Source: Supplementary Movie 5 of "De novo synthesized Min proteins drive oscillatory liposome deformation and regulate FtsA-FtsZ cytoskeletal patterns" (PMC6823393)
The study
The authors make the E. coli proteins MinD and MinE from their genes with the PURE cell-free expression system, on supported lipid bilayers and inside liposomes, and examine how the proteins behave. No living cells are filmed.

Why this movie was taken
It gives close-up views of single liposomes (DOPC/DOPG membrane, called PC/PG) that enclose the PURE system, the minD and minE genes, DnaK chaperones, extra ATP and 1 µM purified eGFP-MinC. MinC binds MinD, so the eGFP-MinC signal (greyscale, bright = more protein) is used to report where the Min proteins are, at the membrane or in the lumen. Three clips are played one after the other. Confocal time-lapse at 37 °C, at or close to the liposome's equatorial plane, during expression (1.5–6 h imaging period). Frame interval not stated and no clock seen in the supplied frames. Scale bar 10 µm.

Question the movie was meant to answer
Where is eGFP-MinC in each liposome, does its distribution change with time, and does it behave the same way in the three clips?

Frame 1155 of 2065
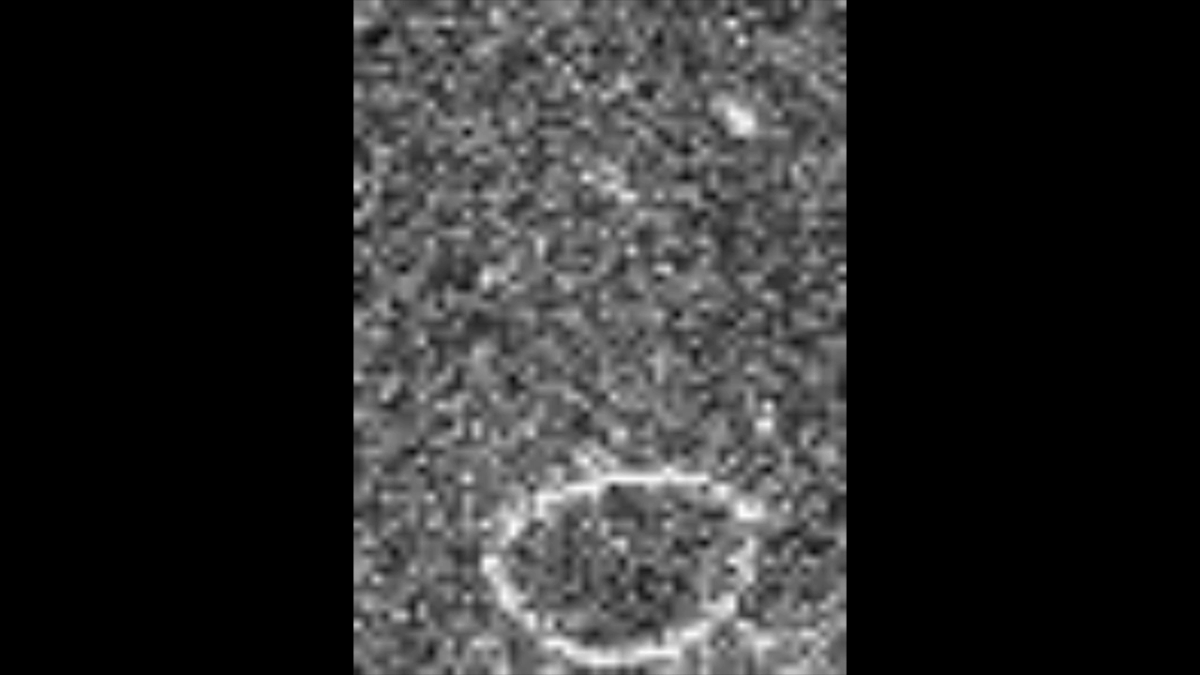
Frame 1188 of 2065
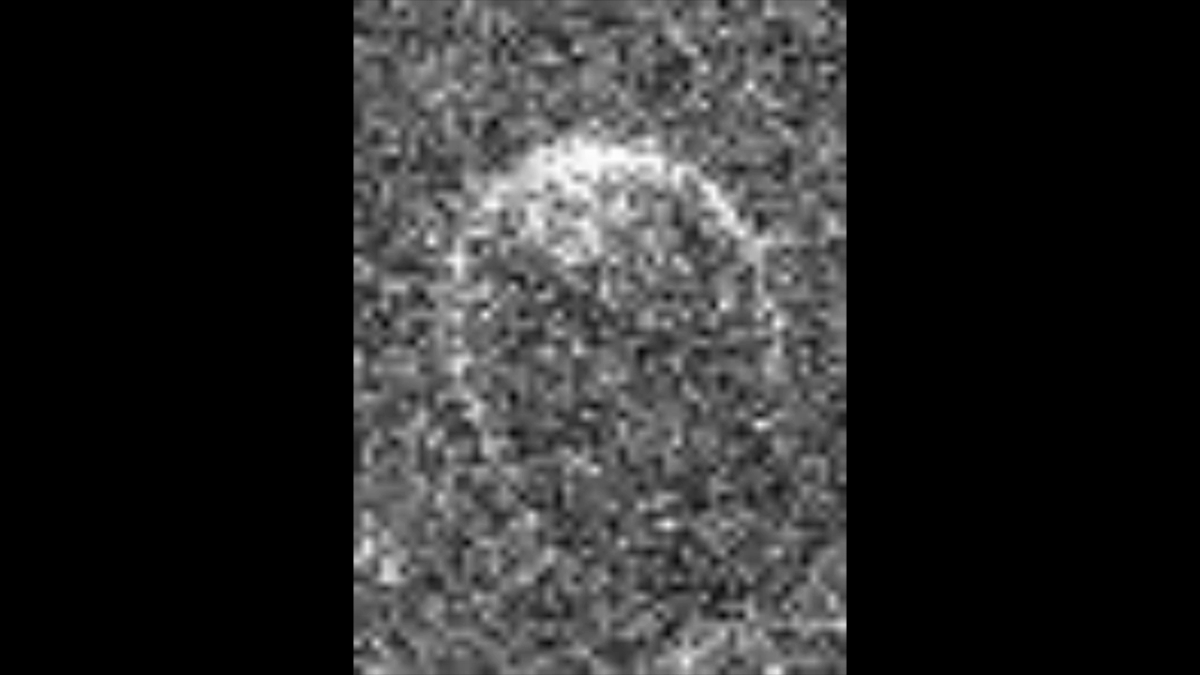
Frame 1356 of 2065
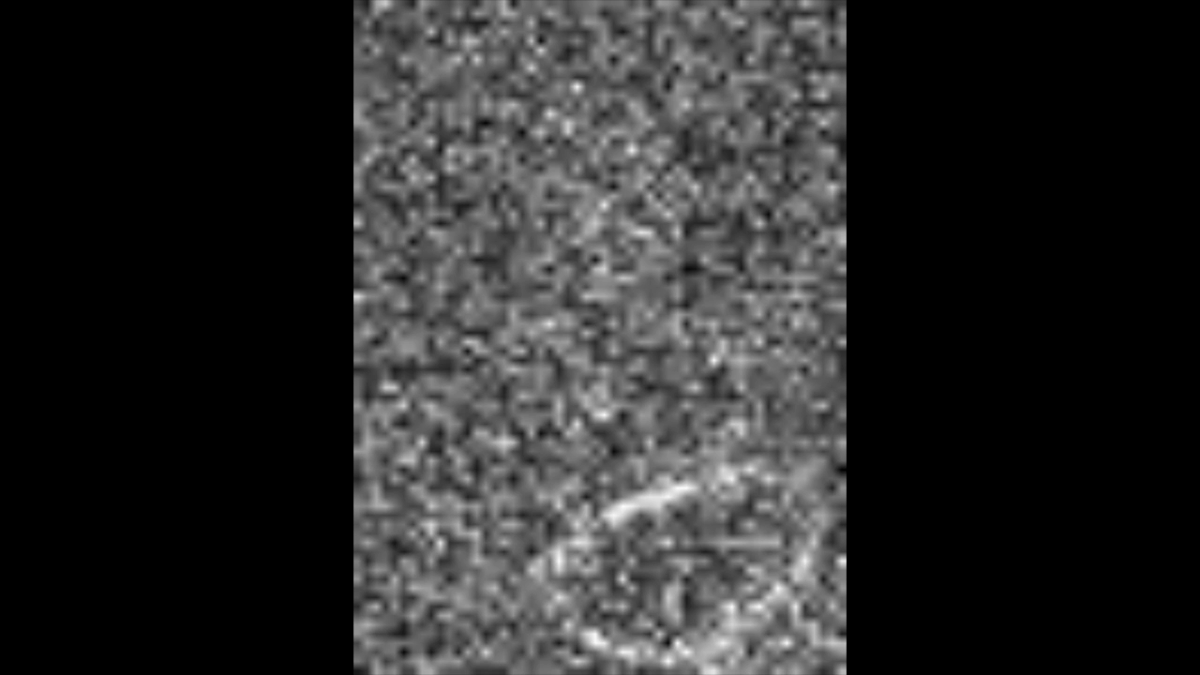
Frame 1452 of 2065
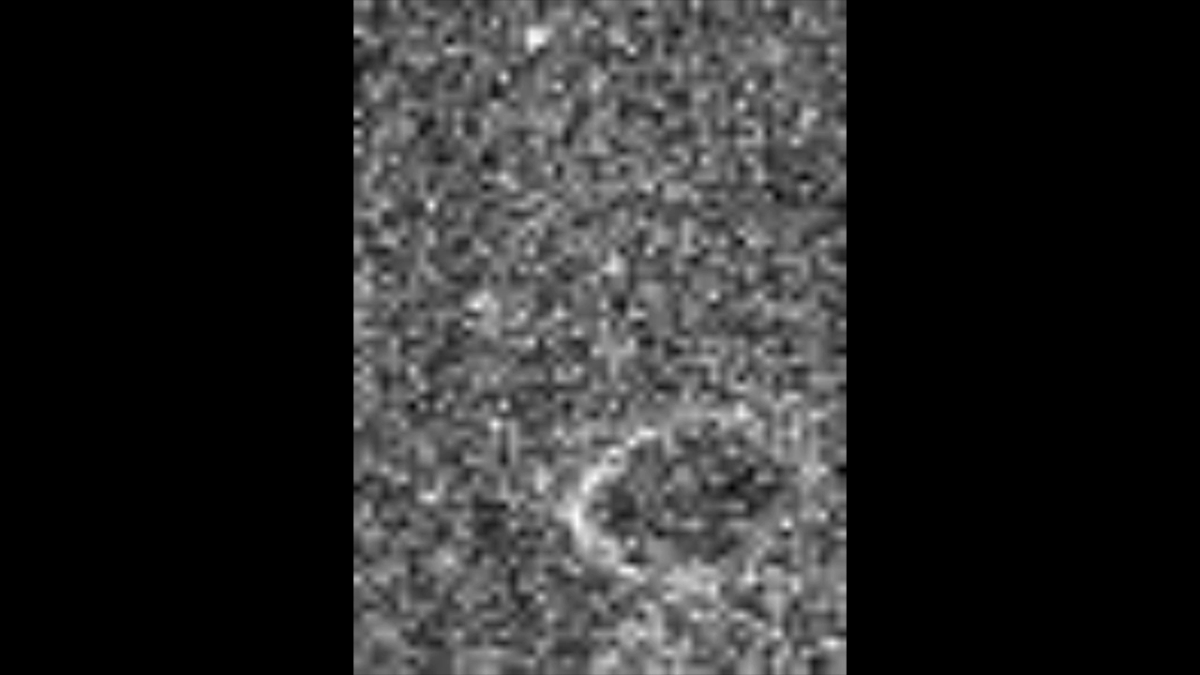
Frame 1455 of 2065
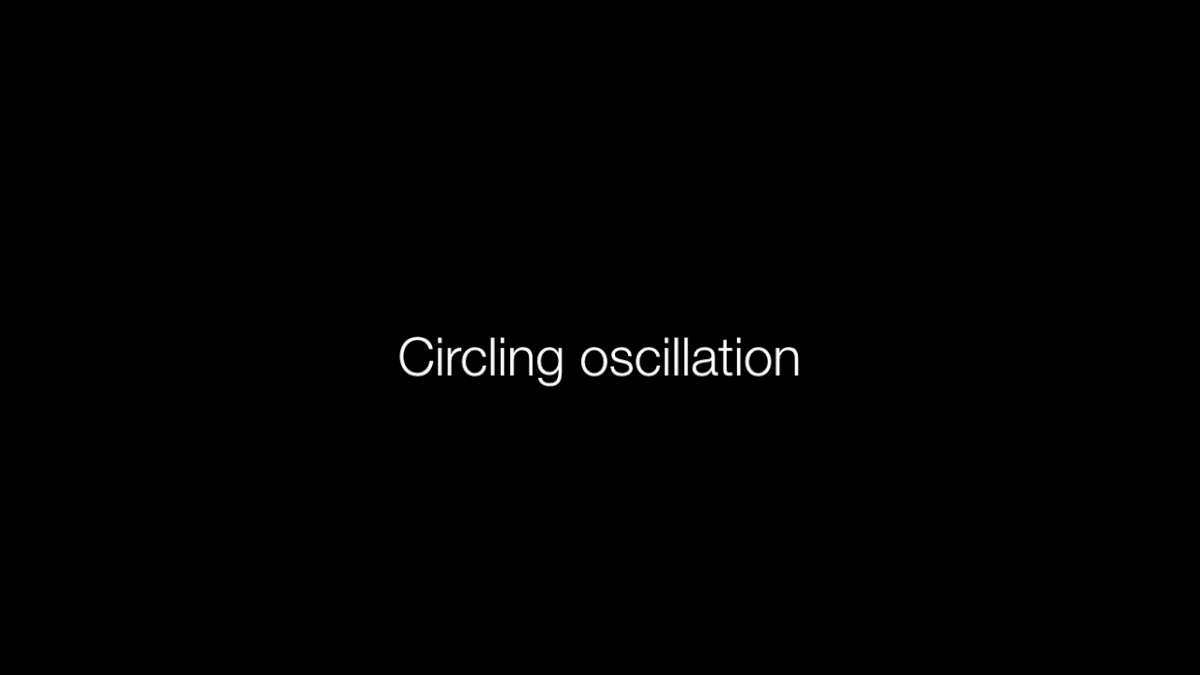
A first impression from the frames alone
One 'pole' of the end-to-end oscillation may be a separate membrane: a nested or attached vesicle coated from the upper lumen. Seen: eGFP-MinC alternates between a cap on the upper membrane (1090, 1202, 1314, 1389) and a closed outline of the lower lobe (1052, 1155, 1352). The lower interior stays near the outside level, including at 790 and 977 when the upper lumen is clearly depleted. At 790 one rim encloses both lobes, with a partition between them. Known: the Min cycle needs one shared soluble pool and accessible anionic membrane. Inference: the oscillator alternates between two membranes facing one lumen, so an internal or attached vesicle can replace a geometric pole. The label 'pole-to-pole' would then hide the fact that an inclusion helps set the axis. Deep folding, or two adhering vesicles with coupled pools, could look alike in one section.

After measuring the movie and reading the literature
One oscillation "pole" is probably an enclosed vesicle
In one lipid bubble labelled as showing end-to-end movement of bacterial Min proteins, one of the two "ends" is the whole outline of a separate compartment, probably a smaller bubble inside, but nothing here shows that this compartment causes the movement.

What is missing comes first. No membrane dye, z-stack or bleaching exists for this clip, so nesting and cause cannot be tested. One test went against me: the upper lumen should refill each time the lower outline fades, and with fixed windows it did so in 1 of 5 events. My earlier windows were hand-picked.

Min proteins cycle between a membrane and the solution beside it. This clip is labelled pole-to-pole. Is the lower pole a patch of the liposome's own wall?

It does not look like one. The lower signal is a closed outline, equally bright on both sides, in 16 segmented frames from 4 of 6 events. The upper signal is an open arc. The lower body tilts, and at 825-829 the host rim is visible beside it. In 4 of 4 whole-rim pulses the upper lumen falls by 64-91 grey levels while the lower interior does not follow (-3, +10, +33, -9). Inside the lit outline, the deepest band is within 8 levels of outside in 13 of 16 frames; the other 3 are raised by 10-30. So there are two separate interiors. A nested vesicle is the simplest reading, but a fold open to the bath, which also holds eGFP-MinC, could look the same.

Comparisons help a little. One MinD-only host holds two inner bodies at outside level without oscillating. In Movie 8 an adhering neighbour behaves differently: only the active vesicle darkens inside. In none of the 5 other movies did I see alternation with a large inner body.

The stronger claim, that the body sets the axis, is weak. Pulses at 777, 881, 925 and 973 come before regular alternation, with the partition plain in the first. In Movie 4 a host with a lower body visible in 5 of 8 events just pulses. Pulsing followed by standing waves is known in droplets. The upper pole also has a compact bright body, so inclusions may help place the axis; this is inference from one liposome.

The paper labels the mode and plots one circumference. Event times agree with this clip under two assumptions, but the stills beside the plot show no lower body. Supplementary Figs 8 and 9 do not address it. In the text and word searches I found no mention of an inner membrane acting as a pole, nor in a limited literature search.

Verdict: alternation and a separate lower interior are seen; nesting is likely (70%); axis setting is untested (25%).

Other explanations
Invagination open to the bath (about 15%). For: interior at outside level, same coated face; the interior level cannot separate it from nesting. Against: no neck seen in section. Not excluded.
Adhering vesicle (about 8%), active itself or coated only at the contact. For: partition between two lobes; Fig. 5 has such pairs. Against: in Movie 8 the active vesicle's lumen darkens when its rim lights, and the neighbour's interior stays at bath level; here the lower outline lights on both sides without interior darkening. One comparison pair.
Folded, continuous lumen (about 4%). For: one rim around both at 785-793. Against: lower interior does not follow the 64-91 level falls in 4 of 4 pulses.
Focus or display artefact (about 3%). For: outline area varies 9,000-31,000 px, so focus or position does change. Against: outside SD 2.7, saturation about 0.001%, repeated antiphase.
For the mode change: falling ATP or a changed MinD/MinE ratio, with the body a passive extra membrane, is favoured. For: the paper offers both ideas and droplets change mode with protein balance. Against: not measured here.

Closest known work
Nearest opened: PMC6823393 (source, opened). Same: this clip, pole-to-pole label, mode transitions, septum and adjacent vesicle in Fig. 5c. Different: no description found of alternation with an inner outline.
PMC9177070 (passages opened): pulsing, then standing, then travelling waves in droplets. Same mode order; no inner vesicle in passages read.
PMC9569390 (passages opened): pole-to-pole in spherical vesicles and mode selection by shape; word search gave no nested or inner vesicle.
Not opened, abstract openings only: PMC6667215, PMC5217063, PMC7986748. Cited but not read: 'Beating vesicles' (reference 28).
Left as new: one liposome in which one station of the alternation is a separate closed outline.

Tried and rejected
Refilling of the upper lumen at each lower release: held in hand-picked windows, failed in 4 of 5 with fixed windows; dropped.
Same liposome in Movie 4: best NCC 0.53, no consistent frame or scale; not established.
Automatic outline detection missed 2 of 6 events and most dim late frames.
A fixed lower ROI is crossed by the moving outline; replaced by medians and depth bands, which still leave raised values at 837-849 and 925-933.
'Lower body visible in all eight Movie 4 pulses' was too strong: 5 of 8.
Checks gave no usable result.

